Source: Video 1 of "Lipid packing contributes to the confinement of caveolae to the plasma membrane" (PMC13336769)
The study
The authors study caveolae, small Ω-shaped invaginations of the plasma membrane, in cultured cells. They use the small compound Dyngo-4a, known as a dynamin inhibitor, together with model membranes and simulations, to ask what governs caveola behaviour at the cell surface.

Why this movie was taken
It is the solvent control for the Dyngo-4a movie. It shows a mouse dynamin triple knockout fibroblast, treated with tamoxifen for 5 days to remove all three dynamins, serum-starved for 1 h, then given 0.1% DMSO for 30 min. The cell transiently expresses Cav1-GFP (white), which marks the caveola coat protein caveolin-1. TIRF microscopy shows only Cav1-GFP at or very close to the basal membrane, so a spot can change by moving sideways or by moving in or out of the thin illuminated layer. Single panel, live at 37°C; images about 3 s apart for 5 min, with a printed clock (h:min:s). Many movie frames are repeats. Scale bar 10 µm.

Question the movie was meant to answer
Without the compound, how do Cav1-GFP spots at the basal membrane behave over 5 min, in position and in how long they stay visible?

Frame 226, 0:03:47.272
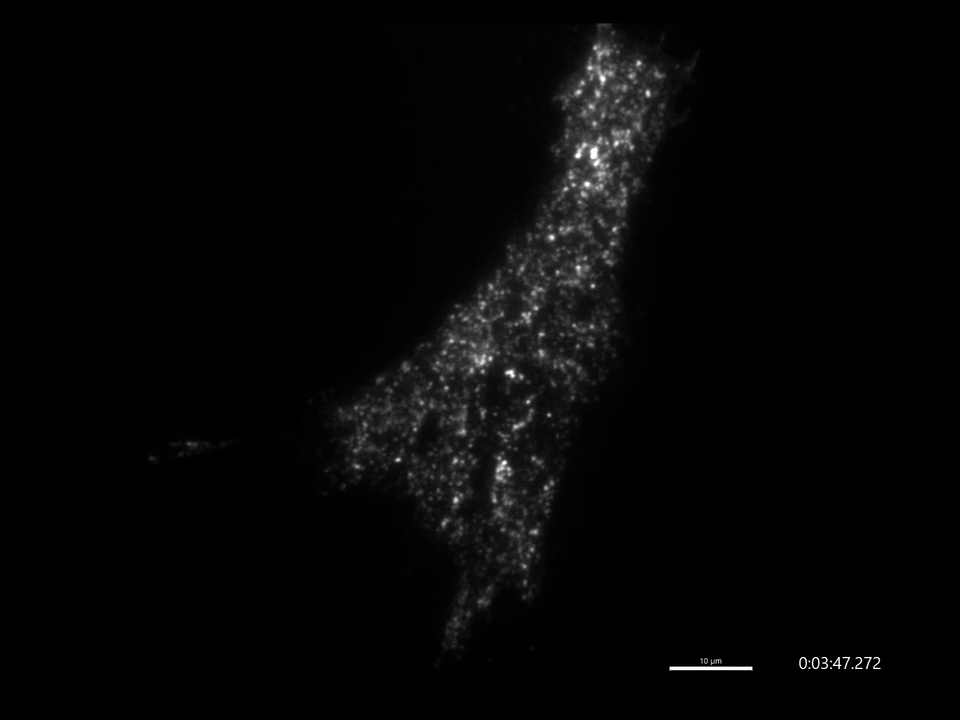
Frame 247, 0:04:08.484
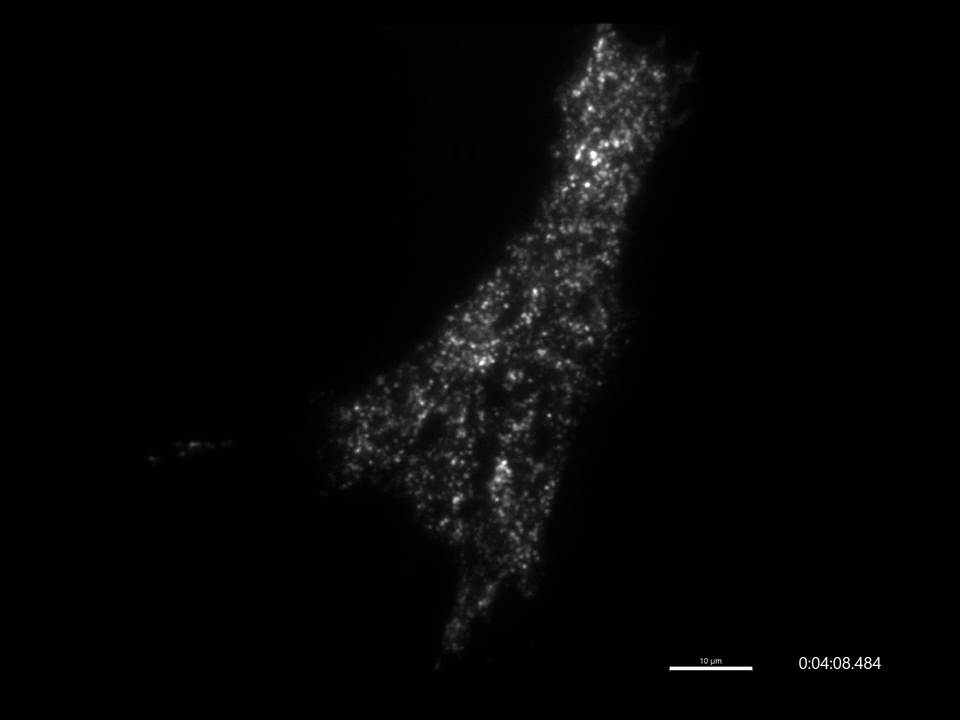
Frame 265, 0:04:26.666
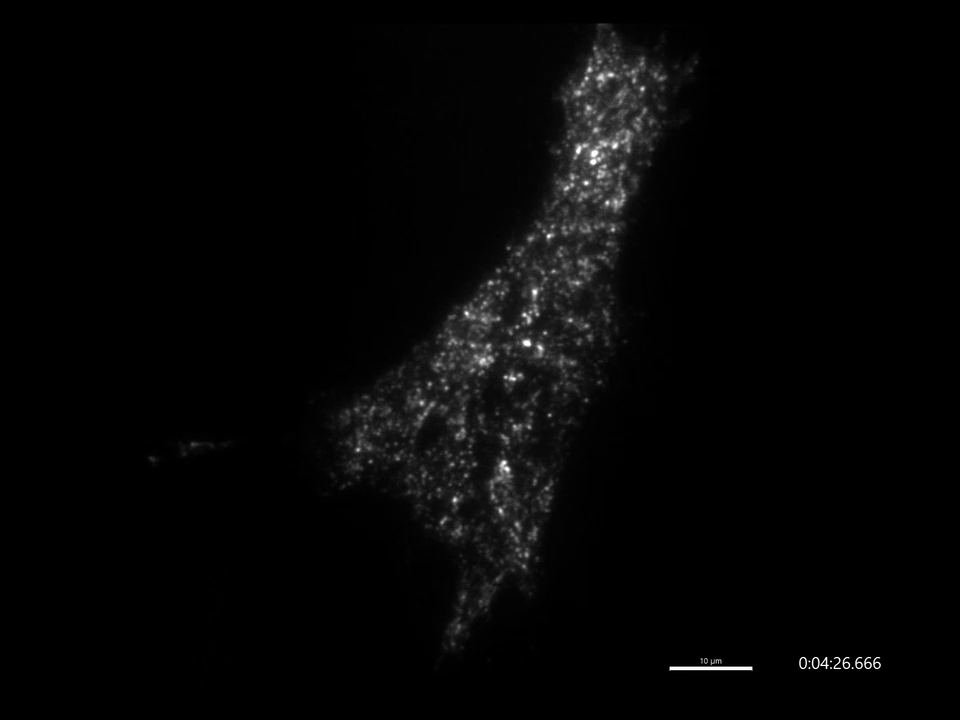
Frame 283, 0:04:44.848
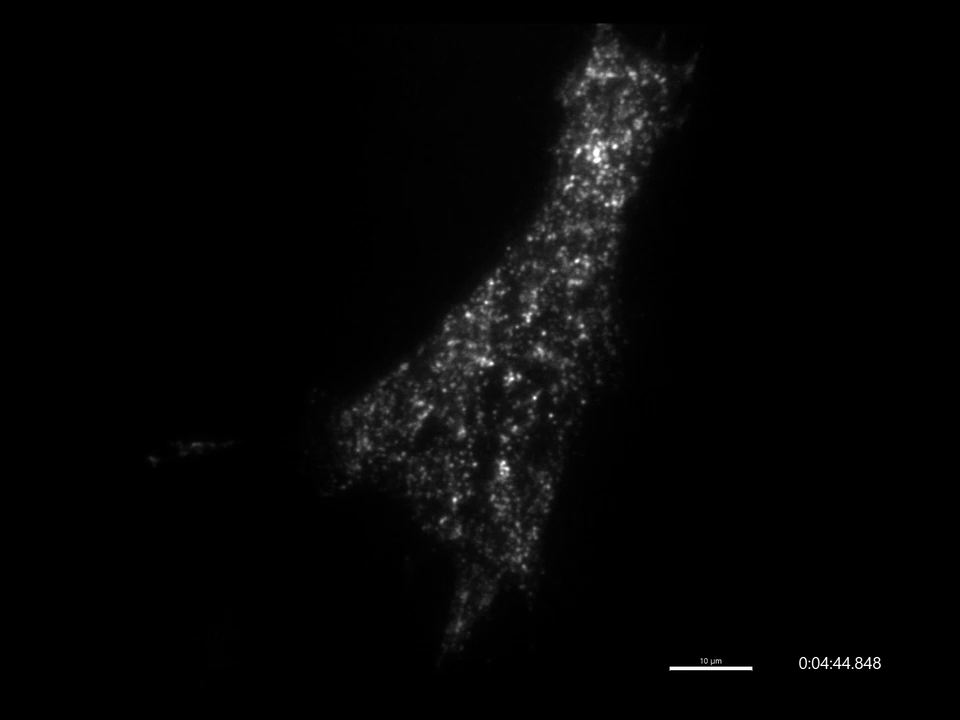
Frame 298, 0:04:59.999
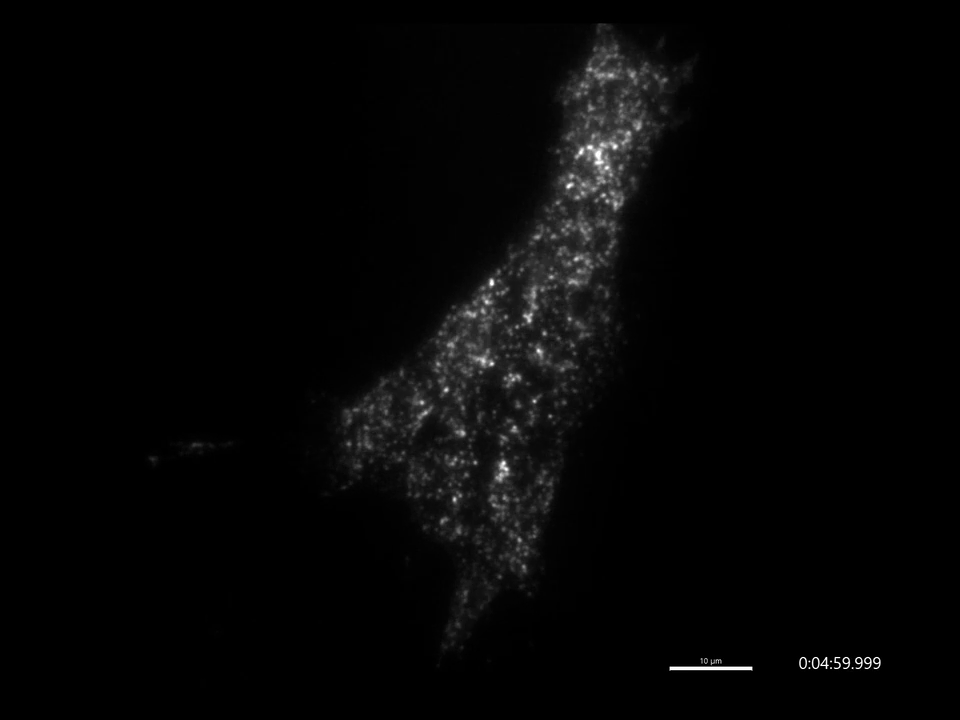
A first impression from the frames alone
A Cav1-rich carrier makes a directed run, pauses beside another assembly, stretches across to it and vanishes without visibly brightening it. Seen: a compact bright punctum travels about 2 µm (4:14-4:26), sits beside a dimmer neighbour, joins it by a bridge at 4:35 and is gone by 4:38, leaving the neighbour diffuse and no brighter (notes). Known: Cav1 vesicles can run and dwell on actin in other cells. Inference: a simple merger that kept its coat in the same plane should have brightened the neighbour. The missing signal therefore suggests tubulation and withdrawal, kiss-like contact with inward return, or coat spreading. If the knockout is complete, none of these steps needs dynamin. It is a single event at 3 s sampling.

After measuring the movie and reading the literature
Bright caveolin body pauses at neighbour, then fades
In one fibroblast treated to remove dynamin, one unusually bright caveolin-rich body slid about 2 µm along the bottom of the cell, paused beside a dimmer cluster, briefly appeared joined to it, and lost about 70% of its light within about 6 s without that light reappearing nearby, which fits withdrawal from the imaged layer better than merging or sideways spreading.

This is one event in one cell, and neither depth, contact, carrier identity nor the knockout of this cell can be tested in the movie. Within those limits, the event is real. The brightest of 283 caveolin spots builds up over about 9 s, moves 2.0 µm in 12 s, pauses beside a dimmer assembly, is joined to it by a bent bridge in a single image at 4:35, and is no longer compact 3 s later. Drift, repeated frames and a whole-cell focus change do not explain it.

The first reader's wording needs two corrections. About half the light is still present as a diffuse patch at 4:38; the fall takes about 6 s. And the neighbour did brighten: partly before the bridge, briefly with it, then back to its pre-bridge level, 20-25% above its level before the run.

The proposed test was whether light is conserved. It is not. The core lost 11k and then 15k display units while no ring out to 5.4 µm gained any. About 70-78% of the added light is gone, and clipping makes the loss a lower bound. That rejects a coat-conserving merger and makes sideways spreading unlikely unless very fast. Departure from the thin illuminated layer is the best remaining explanation, by inference.

Evidence on the other side: three of five hand-picked neighbours dipped by 7-16% as the carrier vanished. Across 66 local spots the median change was +0.9%, but slightly more spots dipped than in other intervals. A little membrane movement may contribute, and the paper itself attributes short tracks to undulations. Contact is uncertain, since about half of the surrounding area lies equally close to a spot this bright. A small transfer to the neighbour is not excluded.

The full sequence was seen in 1 of the 10 strongest transients of Video 1; an automatic search for more was unusable. The Dyngo-4a movie has 3 transient peaks against 197, and injected copies were recovered there. This agrees with the paper's conclusion, but compares one cell with one cell.

The paper reports directed transport and axial exit in control cells as averages, and Figure 1D appears to plot this cell; I found no contact event described. Run-then-dwell Cav1 vesicles (PMC8800513), dynamin-independent caveola release (PMC9929934) and fission/fusion cycles (PMC7054752) are known. This is best read as one vivid example of known caveolin carrier traffic.

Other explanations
Fate rivals (with the 68% above, these sum to 100%):
1. Lateral coat spreading, 12%. For: half the light is diffuse at 277. Against: no ring gain to 5.4 µm at 277, 280 or 283. Spreading with D above roughly 1 µm²/s (my estimate) would escape.
2. Partial transfer, the rest withdrawn, 12%. For: the neighbour ends 20-25% above its pre-run level and the residue within 8 px is about 5k (random SD about 2k). Against: the neighbour was at that level before the bridge; within 20 px the residue is not beyond noise (SD 5-6k).
3. Local membrane undulation, 5%. For: the source paper says short tracks typically derive from undulations; the neighbour and a lower cluster brightened during the run and some spots dipped after it. Against: the carrier translates 2.3 µm and the loss is its own.
4. Coat-conserving merger, 2%. Against: about 70-78% of the added light is lost.
5. Bleaching or video artefact, 1%. Against: surrounding spots persist, images are distinct.

Separate rival on contact: chance near-pass, about 50%. For: 32% of the cell area and 52% of the local area lies within 13 px of a spot at least this bright, and the bridge is in one image. Against: the bridge points at the neighbour, whose signal peaks then.

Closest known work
Nearest, PMC8800513 (opened, passages): Cav1 vesicles in U2OS cells 'go and dwell' along actin, e.g. about 4 µm in 12 s, then stop. Same: run then pause. Different: single focal plane, not TIRF; dynamin not removed; dwell 50-200 s; no bridge-then-loss in the passages read. Left as new: one example of a brief bridge-shaped image and unconserved light after such a run, in a tamoxifen-treated dynamin TKO cell.
PMC9929934 (opened, passages): dynamin2 not required for caveola fission, and its depletion shortens surface duration. Different: population tracking, no contact event in the passages read.
PMC7054752 (opened, passages): review; short-range fission/fusion cycles, coat can stay intact after fusion with early endosomes, recycling. It cites Pelkmans & Zerial 2005 (kiss-and-run), not opened.
PMC7939723 (opened, passages): review; fusion with early endosomes and return to the membrane.
PMC4410672 (abstract only): about 5% of caveolae on dynamic endosomes.
PMC9700719 (abstract only): dynamin absent from caveolae; no substantial change without dynamin.

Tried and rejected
Rejected by test: global focus change, drift, repeated frames; shared local dimming as the main cause, though small dips exist; spreading visible within 5.4 µm; coat-conserving merger; blindness of the detector in Video 2.
Failed or withdrawn: the automatic run-neighbour-loss search gave 1 hit of 52 with a meaningless residual (-10.57) and missed this event, so it counts neither way. My earlier statement that nearby spots did not dim is replaced by the numbers given. Video 3 could not serve as a cavin-1 test (drug-treated, no comparable body). The first script failed on an import.

